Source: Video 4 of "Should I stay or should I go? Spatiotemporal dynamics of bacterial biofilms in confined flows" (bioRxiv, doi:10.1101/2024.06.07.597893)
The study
The authors seed Pseudomonas aeruginosa PAO1 carrying GFP in a straight PDMS-on-glass microchannel (100 × 100 µm cross-section), leave the cells 3 h without flow to adhere, then pump brain heart infusion medium through at a constant rate at about 25 °C. UVC light at both ends confines growth to a central zone. They image the channel and record pressure to study how flow and bacterial development affect each other.

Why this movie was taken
It is the long time-lapse at 20 µL/min. The legend does not name the strain; it is presumably the wild type. It is a composite of brightfield (grey) and GFP fluorescence (green, from the bacteria), in one panel: a long, thin view along the channel, focused at the glass/liquid interface (10X objective). One frame every 30 min; the printed clock runs from 0.00 to 94.50 hours. Scale bar 200 µm. The flow direction is not marked in the frames.

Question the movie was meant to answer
How does the bacterial biomass in the channel vary over time and along its length under constant flow?

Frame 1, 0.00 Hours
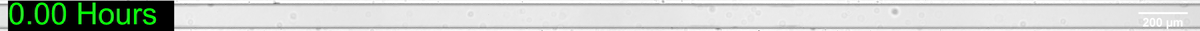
Pseudomonas aeruginosa PAO1 is at the starting point of surface colonisation here: a sparse founder population, held on the walls of a 100 µm square channel, is about to grow under flow. In other work, these rods attach by flagella and type IV pili, raise cyclic-di-GMP, and divide inside a secreted matrix of polysaccharides (mainly Psl and Pel), proteins and extracellular DNA. Medium feeds the growing biofilm and carries away shed cells, but also pulls on it. At 20 µL/min the mean velocity is about 33 mm/s, which I estimate gives a wall shear stress of a couple of pascals in the clean channel. Biomass that narrows the channel at a fixed flow rate should raise the local velocity and shear, so growth can set up its own removal. The movie tests whether these processes settle into a steady balance or alternate between build-up and detachment, and whether that differs along the channel.

At 0.00 hours the lumen is clear along its visible length, with no recognisable GFP signal and only a few small specks that cannot be identified as bacteria. Attached founders are expected after the 3 h without flow, but scattered single cells are probably too small and dim to show at this scale.

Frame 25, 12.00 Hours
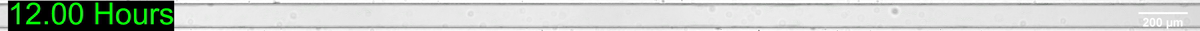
The founder population is probably multiplying on the walls well before any biofilm can be recognised: the lumen still looks clear at 12 hours, but a very faint GFP signal has risen above background from about 10 hours, in small patches and along part of one side wall. The small specks have kept their positions and sizes throughout, so they are probably marks on the channel rather than growing colonies.

The long quiet period is therefore better read as a detection limit than as an absence of attached cells. In the companion movie of early development at the same flow rate, about a hundred rods and small clusters already sit on a third of a millimetre of channel, and the area they cover grows roughly fourfold in 3.5 hours, doubling in about 1.8 hours. Many founders thus withstand the flow there and many daughters stay. A layer only a cell or so deep would still be nearly invisible at this magnification. Some daughters are probably lost as well: at tens of millimetres per second, a detached cell crosses this field in a fraction of a second, leaving little chance to reattach. These frames cannot say how large that share is.

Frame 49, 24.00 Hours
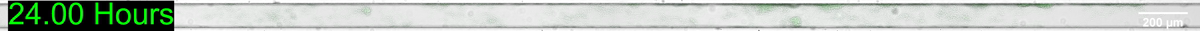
PAO1 has now passed from sparse attachment to visible biofilm growth: division and retention together outpace loss, and GFP-bearing biomass accumulates as separate patches. The signal becomes recognisable by eye at about 16 to 18 hours and then strengthens at the same sites, rising roughly sixfold between 16 and 24 hours. This persistence suggests anchored microcolonies, with daughters probably held by matrix, although the frames cannot exclude some capture of passing cells.

Colonisation is uneven. The densest biomass lines one side wall over part of the channel's length, while weaker patches dot the glass elsewhere and most of the lumen stays open. Corners of a square channel have lower shear, which could favour retention there, but only one side is strongly colonised, so chance founder positions or local wall texture probably matter too. A wall viewed edge-on also stacks more cells along the light path, exaggerating its share. No patch visibly detaches, so growth is not yet setting off large-scale removal.

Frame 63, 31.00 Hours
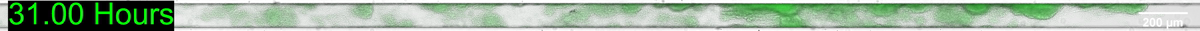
PAO1 has moved from scattered microcolonies to rapid biofilm expansion, and its biomass now begins to narrow the lumen. Until about 30 hours, colonies mostly enlarge where they were seeded: mounds on the favoured side wall bulge inward, one reaching roughly halfway across, while weaker patches broaden elsewhere. This supports local division with retention by matrix as the main source of biomass. Stronger GFP signal mainly reports more cells stacked in the light path, though expression per cell could also contribute.

Between 30 and 31 hours, the densest region changes faster and differently. Its mound loses its rounded outline and becomes an elongated, streaked mass along the wall, joining the neighbouring patch that reaches the opposite wall. Growth alone would hardly reshape it so quickly; flow, accelerated through the constriction, is probably stretching the viscoelastic biofilm, perhaps with some captured cells. Biomass seen across the width need not fill the depth, so complete blockage is not shown. No large-scale loss is evident.

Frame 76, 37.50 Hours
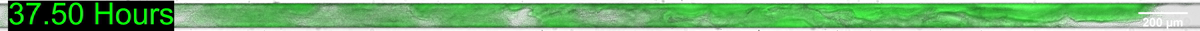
PAO1 has gone from separate colonies to a nearly continuous biofilm, with retention still outpacing loss. Neighbouring patches broaden and merge over several hours, and GFP signal strengthens almost everywhere; a few doublings inside the matrix could explain this, with recapture of shed cells possibly contributing. One gap persists and narrows late, while the abrupt limit at the far end barely moves, probably marking the edge of UVC-suppressed growth.

Flow also remodels the biofilm. Between 31 and 32 hours, a side-wall mound near that limit shifts toward the clock label, gaining a steep leading face and a tapered tail; it then creeps the same way more slowly before merging. This looks like partial yielding of a viscoelastic matrix and suggests flow in that direction, though local tearing could contribute. Lengthwise folds and streaks then spread, consistent with shear.

With the pump still delivering medium, flow probably persists through passages within the depth. No large-scale detachment appears, but local loss could be masked by regrowth.

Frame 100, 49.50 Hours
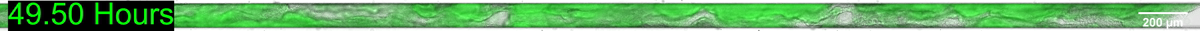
The PAO1 biofilm has moved from net filling to turnover: biomass is lost and replaced locally while the channel stays largely colonised. The earlier persistent gap fills by about 39.5 hours, but weak-GFP, paler areas open elsewhere in abrupt steps. Several sites toward the far half thin by 40.5 hours, the stretch nearest the clock label by 41.5, and four or more separate stretches by 47.5, when about a fifth of the total GFP signal disappears within half an hour. Loss is still partial, but distant sites can already fail within the same interval.

Sinuous, sharp-edged paths run between dense masses, probably where medium is forced through narrow passages, raising shear until matrix yields or tears; a widened path then relaxes the shear and biofilm re-expands. One pale mid-channel stretch regains dense signal between 45.5 and 49.5 hours, a gain of about 2.7-fold that division of retained cells could supply. The biofilm also creeps slowly toward the clock label, which strengthens the idea that flow runs that way. Yet its far edge, stable until now, advances more than 100 µm in the opposite direction, so growth is spreading into the zone where UVC probably held it back. Low oxygen could dim GFP, but the matching brightfield clearing favours real thinning.

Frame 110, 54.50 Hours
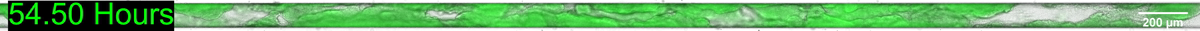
The PAO1 biofilm has moved from patchy turnover to large-scale sloughing, then rapid recovery. Failure comes in steps. The stretch nearest the clock label thins first, between 51 and 51.5 hours; by 52 hours GFP signal and dense texture have dropped together from there to about three-quarters of the way along, removing nearly 40% of the remaining signal, while the far stretch stays mostly dense. Such rapid, linked losses point to mechanical failure: crowding probably raised pressure and shear until matrix tore. If flow runs toward the label, as the biofilm's creep suggests, scouring fragments cannot explain the spread from the label end, whereas a sudden change in pressure could. Another failure, between 53 and 53.5 hours, opens a wide gap in the surviving far stretch, so stretches still fail at different times.

Recovery starts from residual biofilm. Thinned areas brighten progressively, and by 54.5 hours much of the middle is dense again, whereas the newer, barer gap has barely refilled. Retained cells probably divide about once within remaining matrix; improved oxygen supply, which GFP needs to mature, could add to the brightening. At one mid-channel gap, dense biomass on the far side also slides toward the clock label and closes much of it within an hour, faster than division alone would allow.

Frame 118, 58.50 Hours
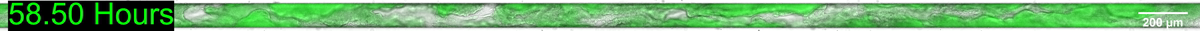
The PAO1 biofilm now repeats smaller cycles of loss and regrowth, each affecting some stretches while others keep filling. Between 55 and 55.5 hours, GFP-bearing biomass thins at several sites, most clearly toward the clock label. The channel is dense over most of its length by 57 to 57.5 hours, then a larger loss follows by 58: a continuous stretch of nearly a quarter of the field, from about a third of the way along to just past the middle, loses around half its signal or more. The barer gap left by the earlier failure narrows from its edges and is largely refilled by 58.5 hours, so its slow start was a delay, probably because little residual biofilm remained to divide or spread inward.

About two-thirds of the way along, biofilm that was dense at 57 hours is crossed by an oblique, thinned path at 58, and by 58.5 most of the neighbouring mass is gone, leaving a weak, rough layer. Forced flow probably undercut the mass until matrix or wall attachment failed; division cannot explain such a fast change. The residue can reseed growth, so the biofilm seems to fluctuate around partial filling rather than settle. By 58.5 hours biofilm also occupies the strip beyond its former far limit.

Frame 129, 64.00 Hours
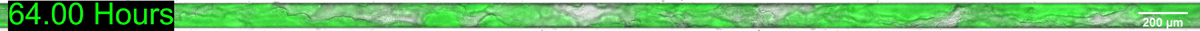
The PAO1 biofilm completes another build-up and loss cycle, and the largest loss again follows near-complete coverage. Residual biomass refills most thinned stretches by 60.5 hours. A brief loss near the clock label and mid-channel at 61 is largely recovered by 62. Then, within the next half hour, biomass drops along about three-quarters of the visible length and total GFP signal falls by more than 40%, the deepest loss so far. Constant flow passes through every constriction in series, so crowded sites may approach failure together; passing fragments or a surge as built-up pressure releases could link them.

About two-thirds of the way along, two facing masses squeeze the passage between them until 60.5 hours. One is reduced to a weak, rough layer by 62, and the opposite mass is mostly gone by 62.5, so removal there proceeds in steps. Flow probably breaks the matrix at its weakest points, leaving an anchored residue whose outline holds through 64.

From 62.5 to 64 the signal rises steadily, doubling in about 2.4 hours, close to the pace of the first expansion of the colonies, so division of retained cells could account for the recovery. The barest mid-channel gap lags, again suggesting that residual biofilm sets the pace.

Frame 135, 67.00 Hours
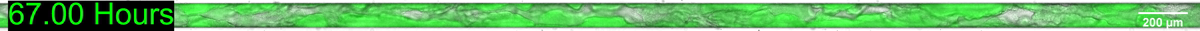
The PAO1 biofilm completes another cycle, with brief filling followed by abrupt, multi-site loss and slower recovery. By 65 hours, most earlier gaps have narrowed or brightened, though pale stretches remain at and beyond mid-channel. Between 65 and 65.5 hours, biofilm thins over about half of the visible length: near the clock label, between there and mid-channel, around and beyond mid-channel, and toward the far end. This again fits shared mechanical failure as passages narrow, although half-hour sampling cannot show which site failed first.

Toward the far end, a dense mass becomes a rough, weak layer around a nearly bare patch. The patch stays open through 66.5 hours, then a bright neighbouring remnant is largely lost by 67, suggesting tearing within the matrix followed by delayed erosion. Meanwhile, the stretch near the clock label recovers substantially by 67, supporting regrowth from residual cells.

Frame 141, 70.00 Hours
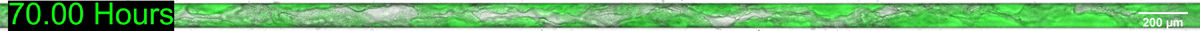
The PAO1 biofilm goes through two separate losses, a patchy one by 68 hours and a more widespread one by 70, with filling between them. Between 67.5 and 68 hours, biomass tears away most completely at two sites between the clock label and mid-channel, leaving sharply bounded gaps, and also thins about 70% of the way along. Between 68 and 68.5, dense biomass bordering one gap slides into it toward the clock label, but both gaps otherwise narrow only slowly through 69.5. Other stretches keep filling, and the pale patch toward the far end closes. At a fixed flow rate, a gap lowers total pressure but does not relieve shear in passages elsewhere, so these can still approach failure.

Around mid-channel, a dense side-wall mass bulges and the pale passage beside it shrinks until 69.5 hours; by 70, both are replaced by a rough, weak-GFP layer. Biomass also drops beside the older gap near the clock label and at sites beyond mid-channel. Narrowing over hours followed by stripping within half an hour supports shear-driven matrix failure, again leaving residue that could seed regrowth.

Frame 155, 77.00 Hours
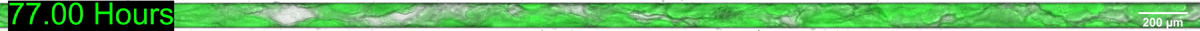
The PAO1 biofilm loses biomass heavily twice, at 71 and 74 hours, and rebuilds after each. Between 70.5 and 71 hours, before the previous loss is repaired, a second one strips much of the middle and the stretch beyond it. Residual biofilm then refills nearly the whole length by 73.5, despite a smaller loss toward the far end at 72.5. By 74, within half an hour, more than half of the GFP signal is gone and nearly the whole visible length has thinned, with only a stretch just beyond mid-channel largely spared. This is the deepest loss so far, and it again follows near-complete filling, fitting slow narrowing that ends in shared mechanical failure. The intervals between losses vary from about one hour to several, so no regular rhythm is evident.

About 70% of the way along, a side-wall mass bulges across the passage until 73.5, then is replaced by a weak layer crossed by oblique, crack-like lines. These lines stay in place as GFP signal strengthens around them and are largely obscured by 77, so the residue is anchored and probably regrows where it sits. A patchy loss interrupts recovery around mid-channel at 76. The barest gap, near the clock label, only narrows from its edges, probably because few cells remain there.

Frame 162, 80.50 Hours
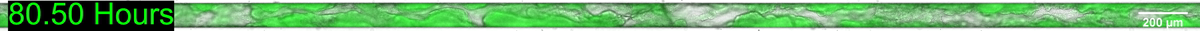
The PAO1 biofilm now fails in close succession, with losses at 77.5 hours, between 78.5 and 79, and at 80.5. The first two each affect many sites, while the third is confined to the far half, so stretches probably reach their failure thresholds at different times.

The first loss thins biofilm from the clock label to well beyond mid-channel, removing nearly 40% of the GFP signal within half an hour. The second removes over a quarter, again at separated sites from near the label to the far end; it is most severe just beyond mid-channel, where a pale gap is left beside an oblique crack-like line that stays in place through 80.5, so some biomass remains anchored. Meanwhile, the gap left before mid-channel at 77.5 shrinks to a narrow neck as neighbouring masses expand, and the long-lived barest gap near the clock label is finally recolonised, so residual or inward-spreading biofilm can eventually restore even poor sites.

Toward the far end, a side-wall mass swells from 79 to 80 hours until it nearly spans the passage, then becomes a rough, weak-GFP layer within half an hour. Constriction probably raised shear until the matrix tore; biofilm elsewhere kept filling.

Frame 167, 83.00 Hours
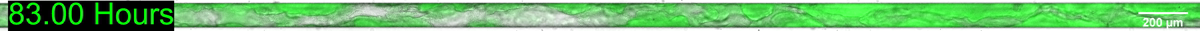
The PAO1 biofilm now splits into two regimes: the half toward the clock label loses biomass in two steps, while the far half refills almost completely. Between 81 and 81.5 hours, biofilm thins at several sites between the clock label and mid-channel. Between 82 and 82.5, that stretch fails more widely, leaving a long, pale, weak-GFP layer that barely recovers by 83. The first loss probably left weakened matrix that flow tore further.

Toward the far end, the rough residue left at 80.5 hours keeps its internal landmarks as GFP signal rises gradually, while side-wall biofilm spreads into the pale passage beside it. This strongly supports anchored regrowth, and one or two doublings could account for it. The gap just beyond mid-channel changes differently: neighbouring biomass encroaches from 81.5, then between 82 and 82.5, as the adjoining stretch fails, its long-lived crack-like line disappears and the masses around it are rearranged and partly lost. The gap narrows but keeps a weak signal, so here the biofilm was redistributed rather than filled by new growth.

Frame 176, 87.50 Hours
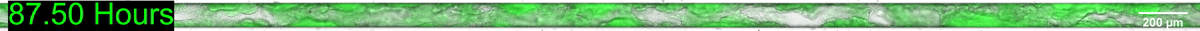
The PAO1 biofilm's two regimes prove to be temporary, out-of-step phases of one build-up and loss cycle. The dense far half fails at several sites between 83 and 84 hours, while the previously thinned near half refills by 85. Opening one half therefore did not spare the other, as expected if constant flow keeps shearing each remaining constriction. Between 85 and 85.5 hours a wider loss takes about a quarter of the GFP signal at once from three separate regions: between the clock label and mid-channel, around mid-channel, where a new gap opens, and toward the far end.

Toward the far end, a small wall-attached remnant beside the earlier bare patch holds its position and broadens from 84 to 87 hours as GFP signal strengthens around it, supporting anchored regrowth. The mid-channel gap only narrows by 87.

With most of the channel refilled, biomass then drops along most of it between 87 and 87.5 hours. That wall remnant is stripped, while the mass on the opposite wall survives. Widespread narrowing probably brought many sites near failure together, with released fragments or a pressure surge spreading damage; division or dimmer GFP alone cannot explain the matching brightfield clearing.

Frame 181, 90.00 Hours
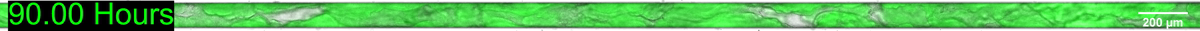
The PAO1 biofilm rebuilds along most of the channel after the 87.5-hour loss, while two local failures interrupt the filling without spreading into a wider collapse. GFP signal rises gradually in the weak layers, and most stretches are dense again by 90 hours, about two and a half hours later. One or two doublings of retained cells could supply much of this. The barest gap, about two-thirds of the way along, only narrows from its edges, again consistent with few residual cells.

Just before mid-channel, facing masses squeeze the pale passage between them until 88.5 hours. They are reshaped by 89, then partly replaced by a rough, weaker layer at 89.5. Near the clock label, a sharply bounded oblique gap opens in the same half hour and persists at 90. Constriction probably raised shear until matrix yielded at both sites. Their shared timing could reflect a common pressure disturbance, but near-complete coverage evidently does not make every stretch fail together.

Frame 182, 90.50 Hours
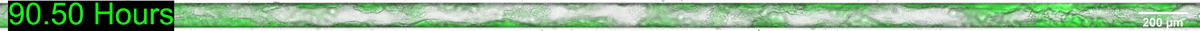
The PAO1 biofilm fails along almost the whole visible channel within half an hour, the most extensive loss so far. GFP signal and dense texture drop together from near the clock label to the far end, too fast for cell death or dimmer GFP to explain, so biomass has been torn out. My last note took the two local failures as a sign that near-complete coverage need not bring every stretch down; that resistance was only brief.

What survives is mainly biofilm along the side walls, flanking a pale, rough, weak-GFP core. Toward the far end, the core opens roughly along a sinuous line that ran between dense masses at 90 hours. That line was probably a narrow flow passage, where shear and pressure rose until the matrix tore and the passage widened. Side-wall attachment and lower shear in the corners probably protect the remnants, which, with the thin residue on the glass, could reseed growth.

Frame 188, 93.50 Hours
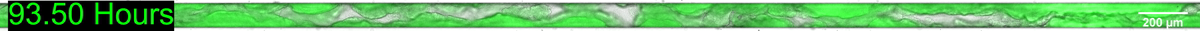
The PAO1 biofilm rebuilds within three hours of its most extensive loss, because tearing left anchored biomass along nearly the whole channel. Recovery is mostly gradual: side-wall remnants thicken inward while GFP signal rises in the weak core between them. Toward the far end, a notch in the remnant's edge keeps its position as facing masses close in, leaving only a dim seam by 93 hours. This supports regrowth in place: the total signal rises about 2.4-fold, at first doubling in about two hours, close to the pace at which the first colonies expanded. The founders needed 16 to 18 hours to become recognisable, so even severe sloughing does not reset colonisation. The barest gap, just past mid-channel, again lags and closes from its edges.

Flow is confined once more to narrow, sinuous paths. Between 92.5 and 93 hours, one path lengthens toward the far end through recently refilled biofilm, probably because rising shear tears or displaces matrix there. No wider failure follows by 93.5, but the narrowing passages probably raise shear again.

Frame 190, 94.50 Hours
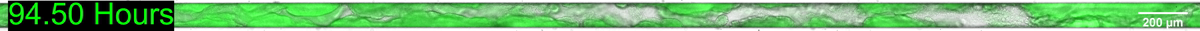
The PAO1 biofilm ends the movie in another partial collapse, so the narrowing seen at 93.5 hours did lead to wider failure. Between 93.5 and 94 hours, biomass tears away at several sites from mid-channel toward the far end, while the stretch near the clock label and the far end itself stay largely dense. About 70% of the way along, a thick side-wall mass is replaced by a rough, weak-GFP layer, but biofilm on the opposite wall survives. Farther on, the pale passage widens across most of the channel, probably as concentrated shear tore its margins.

From 94 to 94.5 hours the stripped areas barely change and the surviving patches brighten slightly, suggesting that failure is brief and regrowth slow. After nearly four days, biomass has reached no steady level: growth refills the channel over hours, flow removes biofilm within half an hour, and anchored residue restarts the cycle, with stretches often out of step.

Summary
Pseudomonas aeruginosa grows on the channel walls, probably held by secreted matrix, while constant flow feeds the biofilm and pulls on it. Very faint GFP signal rises from about 10 hours, and patches become recognisable at 16 to 18 hours. These microcolonies enlarged mostly in place, with signal doubling in about 2.3 hours between 24 and 30 hours, then merged and covered nearly the whole length by 37.5 hours. Local turnover followed, then the first large-scale sloughing at 51.5 to 52 hours. Thereafter the biofilm alternated between refilling over hours and losing biomass within half an hour. Losses of a quarter or more of the total signal came at about 62.5, 65.5, 71, 74, 77.5, 79, 85.5, 87.5 and 90.5 hours, at irregular intervals, the deepest being 74 (about 55%) and 90.5 (about 66%). At fixed flow rate, narrowing passages probably raise shear and pressure until matrix tears, widening the path and relieving stress. Anchored residue then regrows at roughly the pace of the first expansion: the channel was largely refilled by 93.5 hours, and another partial collapse had begun by 94. A simulation of P. aeruginosa biofilm under constant flow also gives repeated growth and large detachments, stochastic in size and area (PMC13669389). This movie shows neither pressure nor matrix, so the mechanism is inferred.

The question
The movie answers this partly. Over time, biomass rises from undetectable to near-complete coverage (37.5), then fluctuates without settling, with slow gains and abrupt losses (51 to 52, 62 to 62.5, 73.5 to 74, 90 to 90.5). Along the channel, biomass is uneven and often out of step: at 83 hours the far half was full and much of the near half stripped, and at 94.50 gaps from mid-channel onward sit between dense ends. Some losses nonetheless strike most of the length together. The far limit of growth, stable at first, was later crossed. GFP viewed from one side, focused at the glass, cannot give biomass through the depth, and one channel cannot show how reproducible the timing is.

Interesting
First, anchored residue seems to act as a seed bank. Small remnants and crack-like landmarks kept their positions while biofilm regrew around them, and the barest gaps recovered last. I am fairly confident. Confocal imaging with matrix and viability stains, tracking residual thickness against recovery time, would test it.

Second, the biofilm flows as well as grows. Where its texture moves between frames, it creeps mostly toward the clock label, and dense masses occasionally slide that way into gaps (53.5 to 54, 60 to 60.5, 68 to 68.5, 89 to 89.5 hours), filling spots about 30 µm across with a 2.5- to 3-fold rise, against a typical 1.2-fold per half hour from regrowth. Flow therefore probably runs toward the label. I am fairly confident of the sliding. Imaging every few seconds with embedded tracer beads would test it.

Third, distant stretches sometimes failed within the same frame interval, and at other times separately. Pressure surges, scouring fragments or coincidentally similar thresholds could link them. I am unsure which. Fast imaging synchronised with pressure recording would show the failure order, and matrix mutants (Psl, Pel) could test whether cohesion sets the threshold.

